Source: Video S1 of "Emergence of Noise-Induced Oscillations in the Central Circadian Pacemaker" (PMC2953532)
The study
The authors ask what loss of the clock activator gene Bmal1 does to PER2 expression in the suprachiasmatic nucleus (SCN) and other mouse tissues, comparing SCN explants with dissociated SCN neurons and with mathematical models. Bmal1-null mice were already known to lose circadian rhythms in wheel-running.

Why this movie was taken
It shows the intact-tissue case, for comparison with dissociated neurons (Video S2). It is an organotypic SCN slice (400 µm) from a 4-10-day-old Bmal1-/- pup carrying the PER2::LUC reporter, cultured 2-3 weeks and imaged at 36°C with a 4x objective and cooled CCD camera. Medium was changed to fresh medium with luciferin just before imaging; no drug is mentioned. Grey level is bioluminescence: brighter means more PER2::LUC signal. Single panel. Methods give 29.8 min exposures every 30 min for 7 days; the file has 325 frames, probably one per exposure (not stated). No clock or scale bar is printed.

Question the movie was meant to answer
How does PER2::LUC bioluminescence behave over several days in a Bmal1-/- SCN slice, and how does it compare between cells across the tissue?

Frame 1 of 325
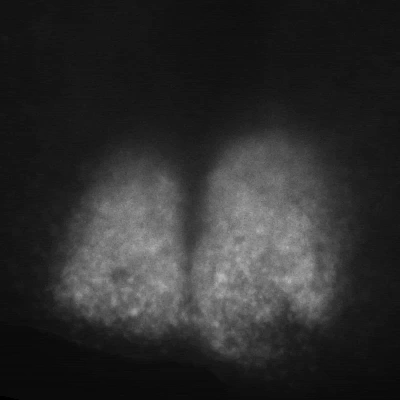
The suprachiasmatic nuclei sit as a pair of densely packed neuron clusters on either side of the third ventricle, whose midline shows as the dark cleft between two glowing lobes, above the optic chiasm. In a normal SCN neuron, CLOCK:BMAL1 switches on Per and Cry, and PER-CRY complexes then shut that activator off, giving a cycle of about 24 h. Neurons synchronise by exchanging signals such as VIP, which through cAMP, calcium and CREB can also act directly on the Per promoters. This slice lacks BMAL1, so the core loop has lost its activator. The experiment asks what PER2 does when the network is intact but the cell-autonomous oscillator is not.

PER2 is clearly still being made: the PER2::LUC fusion protein glows throughout both nuclei and falls off steeply in the surrounding hypothalamus. Some Per2 drive must therefore be independent of BMAL1, probably through CREB or other activators. Levels are broadly similar on the two sides, with brighter cell-sized spots, most distinct ventrally, suggesting cells differ in PER2 content, although light from overlapping cells in the thick slice blurs this. The recent medium change may have boosted expression. A single exposure cannot reveal rhythm or synchrony.

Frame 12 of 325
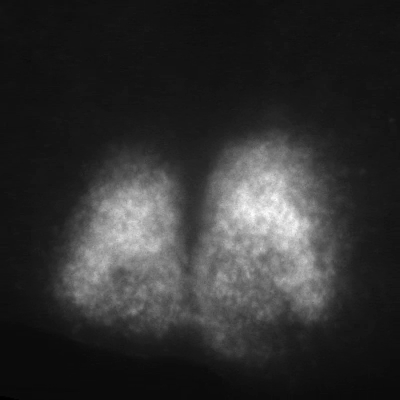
Neurons in the dorsal and central parts of both nuclei accumulate PER2 together over about 5 h (if one frame is one exposure), while ventral neurons hold level for about 4 h and then dim. PER2::LUC climbs fastest over the first 3 h or so. It rises most in the right dorsolateral band, by about 80%, and by a third to a half in the central and dorsal left. The two nuclei still keep pace as wholes: both crest at about 4 h and have just begun to fade together, the ventral cells first.

Because whole neighbourhoods of cells rise together without BMAL1, a shared drive is likely, probably cAMP/calcium acting through CREB on Per2 and spread by intercellular signals such as VIP. The fresh medium could have triggered it. Luciferin uptake alone would be expected to brighten ventral cells too, so it fits less well, although uneven penetration remains possible. The dorsal bias may reflect the different neuron types of shell and core. One rise does not show an oscillation.

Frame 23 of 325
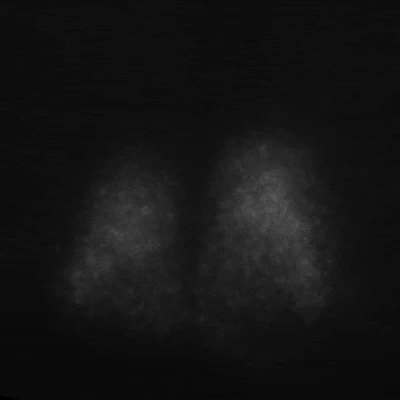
PER2 is now being lost faster than it is made in neurons throughout both nuclei. Over about 5.5 h, PER2::LUC falls continuously, gently at first and then more steeply, to a small fraction of its earlier level. Ventral neurons come close to background, while the dorsal-to-lateral band, especially in the right nucleus, stays brightest. A few cell-sized spots stand out in the faded tissue, so cells have not all dropped to the same level.

A fall within hours fits reduced Per2 transcription combined with rapid PER2 turnover, which in other cells involves CK1 phosphorylation and proteasomal degradation. The shared drive proposed earlier, probably cAMP/CREB, has perhaps waned across the network. PER-CRY feedback may contribute, but its usual target, CLOCK:BMAL1, is missing. Luciferin loss or failing cell health could also dim the whole slice; a later recovery without new medium would argue against both. One rise and fall could still be a transient response to the medium change.

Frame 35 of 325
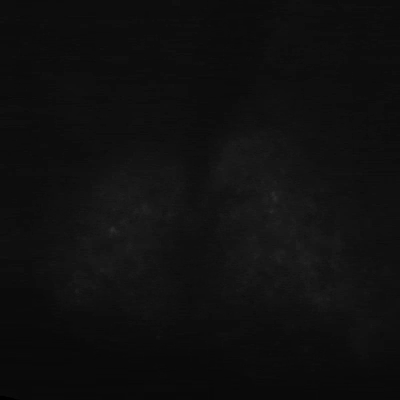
PER2 reaches a trough across both nuclei. Over about 6 h, PER2::LUC keeps falling for the first 3 to 4 h, then levels off just above background, and the dorsolateral band of the right nucleus loses most of its lead. A decline that slows as it nears a floor is what continued PER2 degradation would give when little new PER2 is being made; low residual synthesis probably sets the floor.

A few neurons, including a small group in the central right nucleus and one in the central left, still stand out and hold roughly steady over the last 2 h while their neighbours are nearly dark. These cells probably keep their own Per2 drive or clear PER2 more slowly, so the shared decline does not fully override differences between cells. Their persistent glow shows that luciferin is not exhausted, at least around them, though fading health elsewhere remains possible. There is no clear network-wide recovery yet, so this is still one rise and fall.

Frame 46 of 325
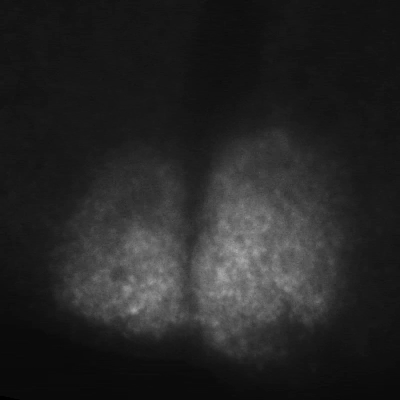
PER2 production switches back on across both nuclei, so the first rise and fall was not a one-off response to the medium change. PER2::LUC stays at its floor for about 2 h, then climbs steeply over the last 3 h or so. With no medium change mentioned, this recovery argues strongly against luciferin exhaustion or failing cells as the cause of the trough.

Within the nuclei, ventral and medial neurons start first, nearly together on the two sides, and dorsal and lateral neurons follow 1.5 to 2 h later. Ventral cells also faded ahead of the dorsolateral band, so the dorsal bias I noted earlier may partly reflect later timing rather than stronger drive. The surrounding hypothalamus begins a faint, diffuse brightening about 3 h before the nuclei turn up, so a slice-wide influence may have preceded the network's own rise.

The ordered onset inside the nuclei suggests coupled cells recruiting one another, probably through VIP, cAMP/calcium and CREB acting on Per2. VIP neurons are concentrated in the ventral core (PMC7341843), which makes it a plausible starting point. An outside disturbance remains possible. Two rises show recurrence, but not yet a regular period.

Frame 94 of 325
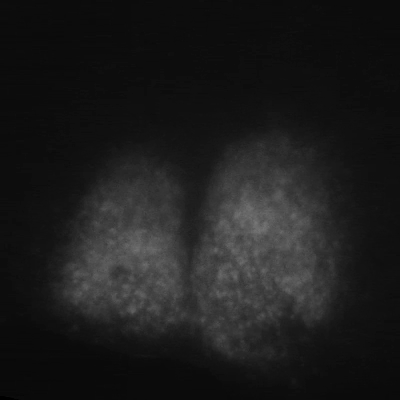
The Bmal1-/- network completes a second PER2 cycle and carries a third to its crest, repeating the same regional order. If one frame is one exposure, PER2::LUC peaks about 4 h in, collapses to near background by about 15.5 h, then rises again and levels off by the end. Ventral and medial neurons again lead the rise, the right side about an hour ahead of the left, and by the end the central and dorsal cells have caught up while ventral cells are already fading. That supports timing as part of the earlier dorsal bias.

The two nuclei crest almost together. Recurrences are roughly 19 to 22 h apart, shorter than the usual 24 h, but too few to establish a stable period. In wild-type slices activity starts in the extreme dorsomedial lip, passes into the ventral core and then spreads to the shell (PMC7341843). Here core still precedes shell, but the ventral cells start about an hour before the dorsomedial edge. VIP-rich core cells recruiting the rest through cAMP/CREB would fit, though that is a guess. Delayed PER-CRY feedback onto such signalling could end each rise.

This third wave crests at little more than half the previous peak. Coupling or drive may be weakening, or luciferin declining.

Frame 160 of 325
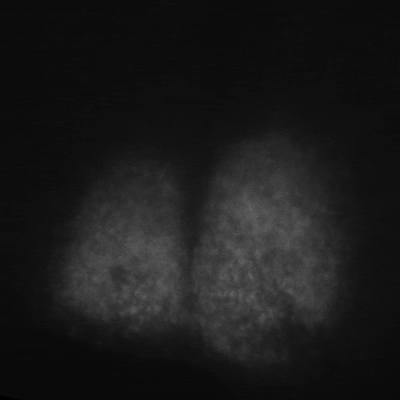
The Bmal1-/- network is still producing coordinated PER2 waves, but their depth, size and timing vary. If one frame is one exposure, the third wave fades only partway: PER2::LUC falls to about 40% of its starting level in the right nucleus by 7 h and to about a quarter in the left by 9 h. By about 5 h right ventromedial neurons have already begun making PER2 again, while dorsal and lateral cells are still clearing theirs. A modest peak follows at about 15.5 h, a near-complete trough at 25 h, then a peak about a fifth higher at 33 h. That rebound without new medium argues against the steady loss of drive or luciferin I suggested earlier. Peaks are now roughly 16 to 18 h apart, so the cycle looks irregular as well as short.

Coordination between the nuclei also varies: right ventromedial cells turn up about 3 h before their left counterparts in the weaker rise, whereas both start nearly together in the next one. Ventral and medial cells again lead that rise and are the first to fade.

Coupling therefore seems to survive without a precise pacemaker. Probably random fluctuations in individual neurons are pooled through VIP and cAMP/CREB into shared waves, with delayed PER-CRY feedback ending each one, though a noisy damped oscillator within each cell could contribute.

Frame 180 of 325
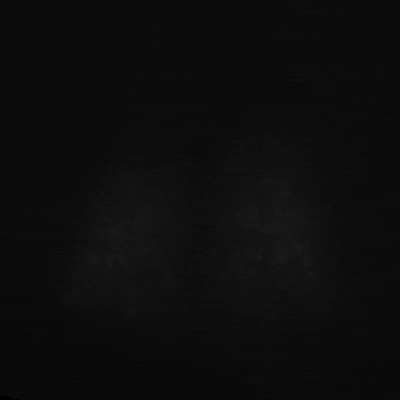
Neurons throughout both nuclei shut down PER2 production together after the stronger wave, and are still clearing the protein. If one frame is one exposure, PER2::LUC holds near its peak for about 1.5 h, then falls steadily, roughly halving every 3 h, to about a seventh of its peak by 10 h. Ventral cells again fade first, while central-dorsal and lateral cells, especially in the right nucleus, hold on longest. A few cells there and in the left nucleus still stand out faintly, so decay is not identical from cell to cell.

This larger wave has already fallen as low as the weaker one before it, and no floor has been reached, so its trough cannot yet be timed. About 18 h have passed since the previous trough. Synthesis probably drops to a low residual level and PER2 is then degraded within hours. Whether waning cAMP/CREB drive or delayed PER-CRY feedback stops synthesis cannot be separated here.

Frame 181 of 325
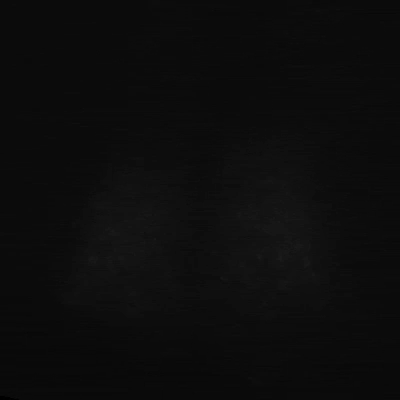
PER2 is still being lost in both nuclei. Over this single step (about 30 min if one frame is one exposure) PER2::LUC drops by roughly a tenth in each, and every region takes part, so degradation still outpaces synthesis and the trough has not been reached. No region has begun the next rise, including the ventral and medial cells that led earlier ones.

What remains is low but not empty. PER2::LUC still outlines both nuclei faintly against the surrounding hypothalamus, and scattered cell-sized spots persist, mostly in the central to lateral part of the right nucleus and the central to lateral part of the left. Much of this is probably the last of the previous wave, not yet degraded, on top of whatever low-level synthesis continues without BMAL1. The brighter cells probably differ in residual Per2 drive or PER2 turnover. One step is too short to tell these apart.

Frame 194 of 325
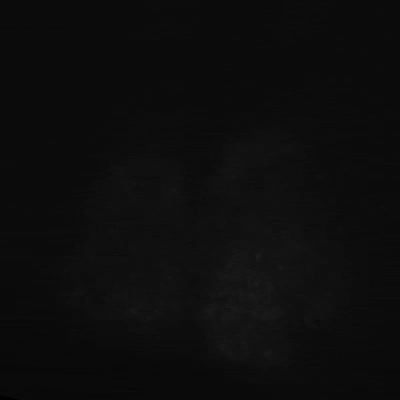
The right nucleus starts the next PER2 wave slightly ahead of the left, after both finish clearing the last one. PER2::LUC keeps falling for about 4 h (if one frame is one exposure), more slowly towards the end, and bottoms out at about half its level at frame 181. The glow seen then was therefore partly leftover PER2 still being degraded.

Ventral and ventromedial neurons in the right nucleus, among the dimmest in the trough, recover first. Within about 1.5 h their PER2::LUC rises several-fold, and the rise then takes in central cells and steepens. Left ventromedial cells begin to climb at almost the same time, but more weakly; the dorsal edges of both nuclei brighten modestly.

Ventral neurons again lead, more strongly on one side, so local recruitment, probably through VIP and cAMP/CREB, seems stronger than coupling across the midline at this moment. Independent noise on each side could decide which starts first. This trough falls about 22 to 23 h after the last, widening the range of intervals and weakening the case for a fixed short period.

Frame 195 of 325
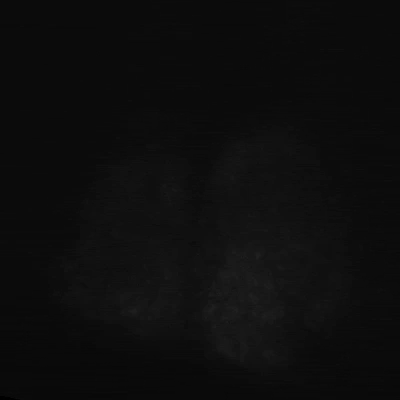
The new PER2 wave is now strengthening in both nuclei. Over this single step (about 30 min if one frame is one exposure), PER2::LUC in left ventromedial neurons rises by nearly half, in a broadening patch around the few cells that were already bright there and toward the midline. The right ventral and ventromedial neurons rise by about a third and remain brighter. Central, lateral and dorsal cells on both sides gain smaller amounts.

The left side's rise is centred on its own early ventral cells, which fits local recruitment, probably through VIP and cAMP/CREB acting on Per2. Delayed input from the right nucleus could also contribute, and one step cannot separate the two. Because every region is now gaining PER2, some drive appears to reach both nuclei, with the left lagging slightly rather than skipping this wave.

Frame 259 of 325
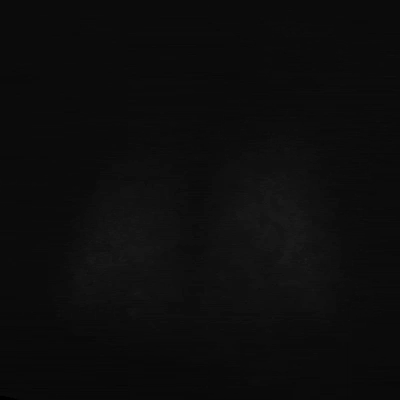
The Bmal1-/- network completes the wave that was starting and then produces another of similar strength, so coordinated PER2 cycling persists. The left nucleus was lagging rather than skipping: PER2::LUC peaks in both about 7 h on (if one frame is one exposure), the left as bright as the right. Neurons then lose most of it over about 9 h, rebuild it over the next 7 to 8 h, and fall close to background by the end, where it is still declining.

Right ventromedial neurons lead the second wave again, with left ventromedial cells only slightly behind; dorsal and lateral cells catch up, then keep PER2 longest. This time the left peaks lower than the right. This repeated right lead fits noise less well than a lasting advantage in excitability or coupling on that side, though two waves cannot settle it.

The low between these waves falls about 19 h after the previous one, shorter than the preceding 22 to 23 h. That variability still favours noisy cells pooled by coupling, probably VIP and cAMP/CREB with delayed PER-CRY feedback, over a precise clock.

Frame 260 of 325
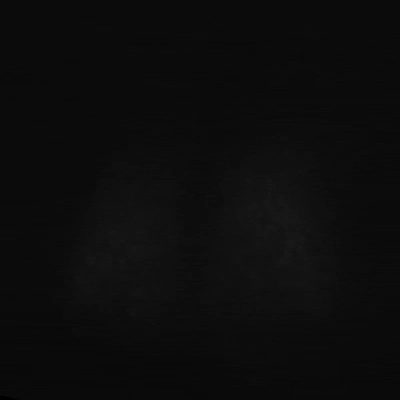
Both nuclei are still clearing PER2 between waves. Over this single step (about 30 min if one frame is one exposure) PER2::LUC falls by roughly a tenth almost everywhere, and no region has begun the next rise.

The remaining PER2::LUC is unevenly shared. It is highest in the central-to-lateral right nucleus and the central-to-lateral left, the areas that lost PER2 last in earlier waves, and lower in most ventral and medial cells. That pattern, and the continuing loss, fit leftover PER2 still being degraded on top of low BMAL1-independent synthesis, so the true floor has not been reached. A few ventral cells in the left nucleus also stand out from dimmer neighbours. They may keep more Per2 drive or clear PER2 more slowly, but whether they will help start the next wave cannot be judged yet.

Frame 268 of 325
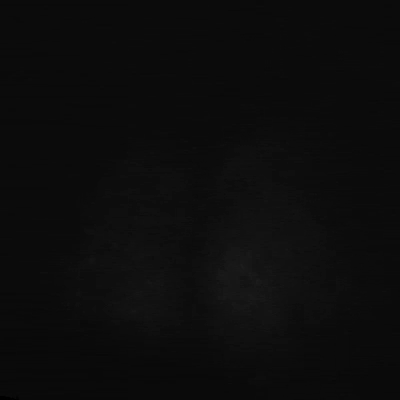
Ventromedial neurons in the right nucleus launch another PER2 wave after the last one finishes decaying. If one frame is one exposure, PER2::LUC keeps falling for about 2.5 h and bottoms out near frame 265, about 19 h after the previous low.

The rise begins within the following hour as a compact right central-to-ventral patch of cells that had just been among the dimmest, and strengthens sharply in the last step. Left ventral cells follow more weakly, around the few that stayed faintly visible through the trough; medial dorsal edges brighten slightly. The persistently bright lateral left cell does not lead, so residual PER2 alone does not pick the starters.

This third consecutive right lead strengthens the case for a lasting side difference, perhaps in excitability or coupling. Local recruitment, probably through VIP and cAMP/CREB, would explain the compact onset.

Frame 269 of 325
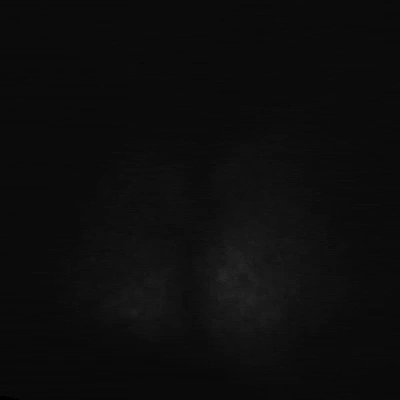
Ventral neurons on both sides are now making PER2 faster than they degrade it, and the new wave is spreading out from its right-sided start. Over this single step (about 30 min if one frame is one exposure), PER2::LUC brightens across the right central-to-ventral patch and extends into more ventral and ventrolateral neighbours. Left ventromedial neurons also rise, forming a broader glow between their early bright cells and the midline, but stay weaker than the right. Dorsal and far lateral cells change little.

The left again builds around its own ventral cells soon after the right, much as at frame 195. That fits local recruitment on each side, probably through VIP and cAMP/CREB acting on Per2, with either weak input across the midline or a shared ventral readiness to fire. A small dim gap persists inside the right patch, so some cells there may be lagging or simply sparse.

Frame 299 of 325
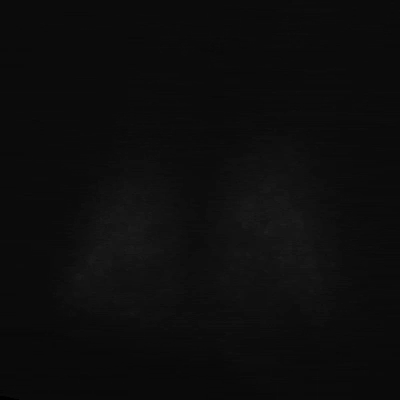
The Bmal1-/- network turns the right-led ventral start into a full PER2 wave in both nuclei, then shuts it down. If one frame is one exposure, PER2::LUC climbs steeply for the first 2.5 h, peaks about 5 to 7.5 h in, and nears background by 15 h. Right ventromedial neurons brighten first; left dorsal and lateral cells catch up by 7.5 h, as ventral cells begin to fade. The last PER2 sits in central-to-lateral cells on both sides.

This order fits recruitment from the core, probably through VIP and cAMP/CREB, although regional timing differences could mimic spread. PER2 loss after the peak probably reflects waning drive or delayed PER-CRY feedback followed by degradation.

Several bright right ventral neurons rise and fade with their neighbours, so cells differ in PER2 level yet share the wave. A dim ventral patch in the left nucleus persists even at the peak, probably sparse or weakly expressing cells. PER2 may still be falling, so the next trough cannot be timed.

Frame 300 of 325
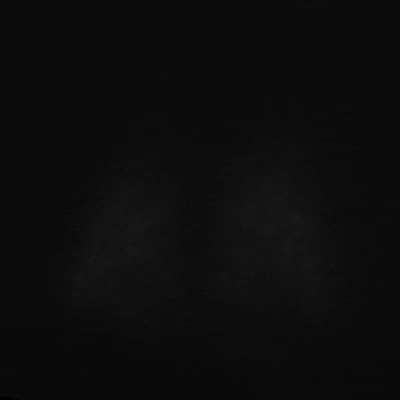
PER2 is low and still falling in both nuclei. Over this single step (about 30 min if one frame is one exposure) PER2::LUC drops by roughly a tenth across them. No region has begun the next rise, including the right central-to-ventral neurons that led the last three.

The low is still not empty. PER2::LUC outlines both nuclei against the surrounding hypothalamus and is highest in central-to-lateral cells of the right nucleus, and in central cells and a ventrolateral group of the left. Most ventral and medial cells hold less. These brighter areas largely match those that lost PER2 last, and with the loss continuing they are probably leftover protein still being degraded on top of weak BMAL1-independent synthesis. Local differences in Per2 drive or cell density could add to the pattern.

About 17.5 h have passed since the last low near frame 265, but with intervals this variable, that does not predict when the network will turn around.

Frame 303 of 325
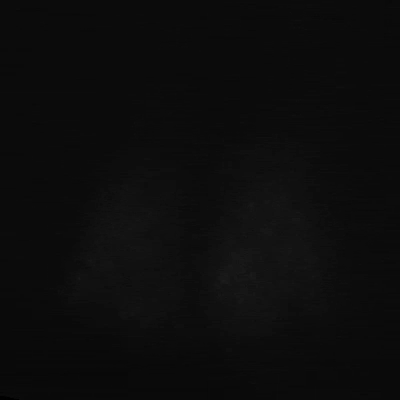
Right ventromedial neurons start another PER2 wave while other cells are still clearing the last one. If one frame is one exposure, PER2::LUC keeps fading in the central-to-lateral cells of both nuclei for about 1 h, especially on the left, confirming that part of the glow at frame 300 was leftover protein. Right ventromedial cells, among the dimmer ones then, brighten slightly by frame 302 and jump in the last 30 min. On the left, only a small ventral group rises, weakly, while central cells keep fading.

Opposite changes in neighbouring regions argue against a slice-wide cause such as luciferin supply or temperature, and favour local Per2 induction, probably through VIP and cAMP/CREB. This fourth consecutive right lead, from nearly the same place, makes a lasting regional advantage more likely than chance.

The overall low falls near frames 301-302, about 18 h after the last, so the starting site is now more reproducible than the interval.

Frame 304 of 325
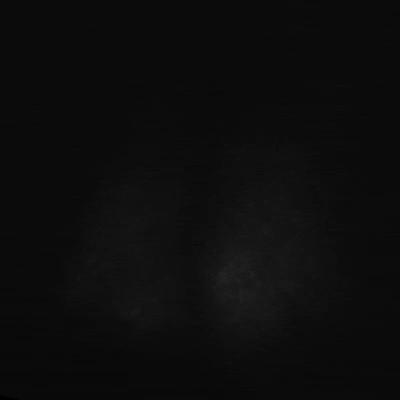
Right central-to-ventral neurons are now clearly making PER2 faster than they degrade it, so the jump at frame 303 was the true start of a wave and not noise. Over this single step (about 30 min if one frame is one exposure), PER2::LUC strengthens in the ventromedial starting patch and also rises in the ventral and ventrolateral cells around it. On the left, the small ventral group and its neighbours toward the midline brighten only faintly, while central-to-lateral cells on that side and dorsal cells on both sides change little.

The patch brightens as a whole neighbourhood, including cells that were dim at frame 303, which fits local recruitment, probably through VIP and cAMP/CREB acting on Per2. Neighbours with slightly later timing of their own could look the same over one step. The left again lags, as in the previous wave, but its rise is still too weak to show whether it will follow.

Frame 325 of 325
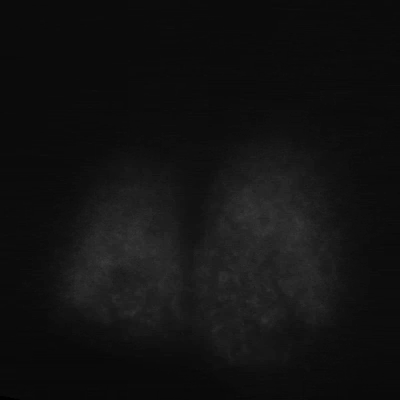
The Bmal1-/- network turns the right-sided start into one more full PER2 wave and is shutting it down as the movie ends. The left nucleus does follow. If one frame is one exposure, PER2::LUC rises steeply in right central-to-ventral neurons within 1.5 h, and left ventral cells strengthen by 3.5 h. Both nuclei are bright 5.5 to 7 h in, the left peaking slightly later. Right ventromedial cells then fade first, leaving dorsal, central and lateral cells brightest.

Fading in the order of onset suggests each region runs a similar-length pulse of Per2 induction, perhaps ended by waning cAMP/CREB drive or delayed PER-CRY feedback, then degradation. Bright ventral neurons still rise and fall with their neighbours.

Across the movie, PER2 cycles in coordinated waves whose peaks fall at irregular intervals of roughly 16 to 25 h, so the intact tissue retains rhythmicity without BMAL1 but not precision. Coupled noisy cells remain my favoured explanation, but this slice alone cannot prove it; dissociated neurons are the needed test.

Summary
The SCN network keeps making coordinated PER2 waves after losing BMAL1, the activator of its core loop. If one frame is one exposure, the tissue peaks nine times in 6.8 days, near frames 9, 54, 92, 125, 160, 209, 242, 282 and 318. The intervals run from about 16.5 to 24.5 h. PER2::LUC falls close to background in most troughs, but only partly between the third and fourth peaks (about 46 to 62 h), because right ventromedial neurons restart before the rest have cleared.

After the first wave, which is already under way when imaging starts, ventral and medial neurons rise first and fade first, while central, dorsal and lateral cells follow, typically by 1 to 3 h. Amplitude declines overall, with a modest rebound at the fifth peak (about 80 h). Damping, falling luciferin or poorer health could contribute to the decline, and the movie cannot separate them.

My working model is unproven: neurons with noisy Per2 drive recruit one another, probably through VIP and cAMP/CREB. Waning drive or delayed PER-CRY feedback then ends each wave, and PER2 is degraded.

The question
PER2::LUC in this Bmal1-/- slice rises and falls repeatedly for the whole recording, with variable interval and size, so it behaves as an irregular, roughly circadian rhythm and not a precise 24 h one. The movie answers this clearly for the tissue (frames 1-46, 94, 160-195, 259-325, and the kymograph).

It answers the cell comparison partly. Cells across both nuclei share the same waves, with regional lags of up to a few hours (frames 46, 195, 269, 325), and bright ventral neurons follow their neighbours while differing in level. Overlapping light in a thick slice prevents firm single-cell claims. The companion movie of dissociated Bmal1-/- neurons (Video S2) gives the contrast: those cells still make and lose PER2 over hours to days, but with no common timing. Pairwise correlation after the first 30 h averages about zero, against about 0.9 between sites in the slice, though overlapping light inflates the slice value. Intact tissue therefore seems needed for the shared rhythm. Dispersal disturbs more than one kind of coupling, so the signal responsible is not identified, and one slice shows no variation between animals.

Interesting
1. Ventromedial neurons start every wave after the first. In wild-type slices the extreme dorsomedial lip is earliest, followed by the ventral core and then the shell (PMC7341843). Here core still precedes shell, but the dorsomedial edge trails the ventral cells, usually by about an hour. The VIP-rich core may be the initiator once the cellular clocks fail. I am fairly confident of the order, less so of the cause. Cell-by-cell phase maps with VIP labelling, VPAC2 blockade, or a cut between core and shell would test it.

2. The right nucleus leads the left in all eight complete rises after the first wave, usually by 0.2 to 1.2 h but by about 3 h at the start of the fourth (frames 112, 194, 268, 303). A lasting difference in excitability, cell number or slice angle could explain this. The lead is consistent here, but it may be peculiar to this slice. Many slices, and a midline cut, would show whether it is general and whether the left depends on right input.

3. The shallowest trough (near frame 110) lies within one of the two shortest peak-to-peak intervals, and one of the two deepest (near 189) within the longest. Across the eight intervals, lower troughs tend to go with longer ones, whereas peak size does not predict the next interval. Incomplete PER2 clearance might go with an early restart, but a longer wait also gives PER2 more time to be degraded, so the direction of cause is open and the sample is small. Many more cycles, and CK1 inhibition to slow PER2 turnover, would test it.

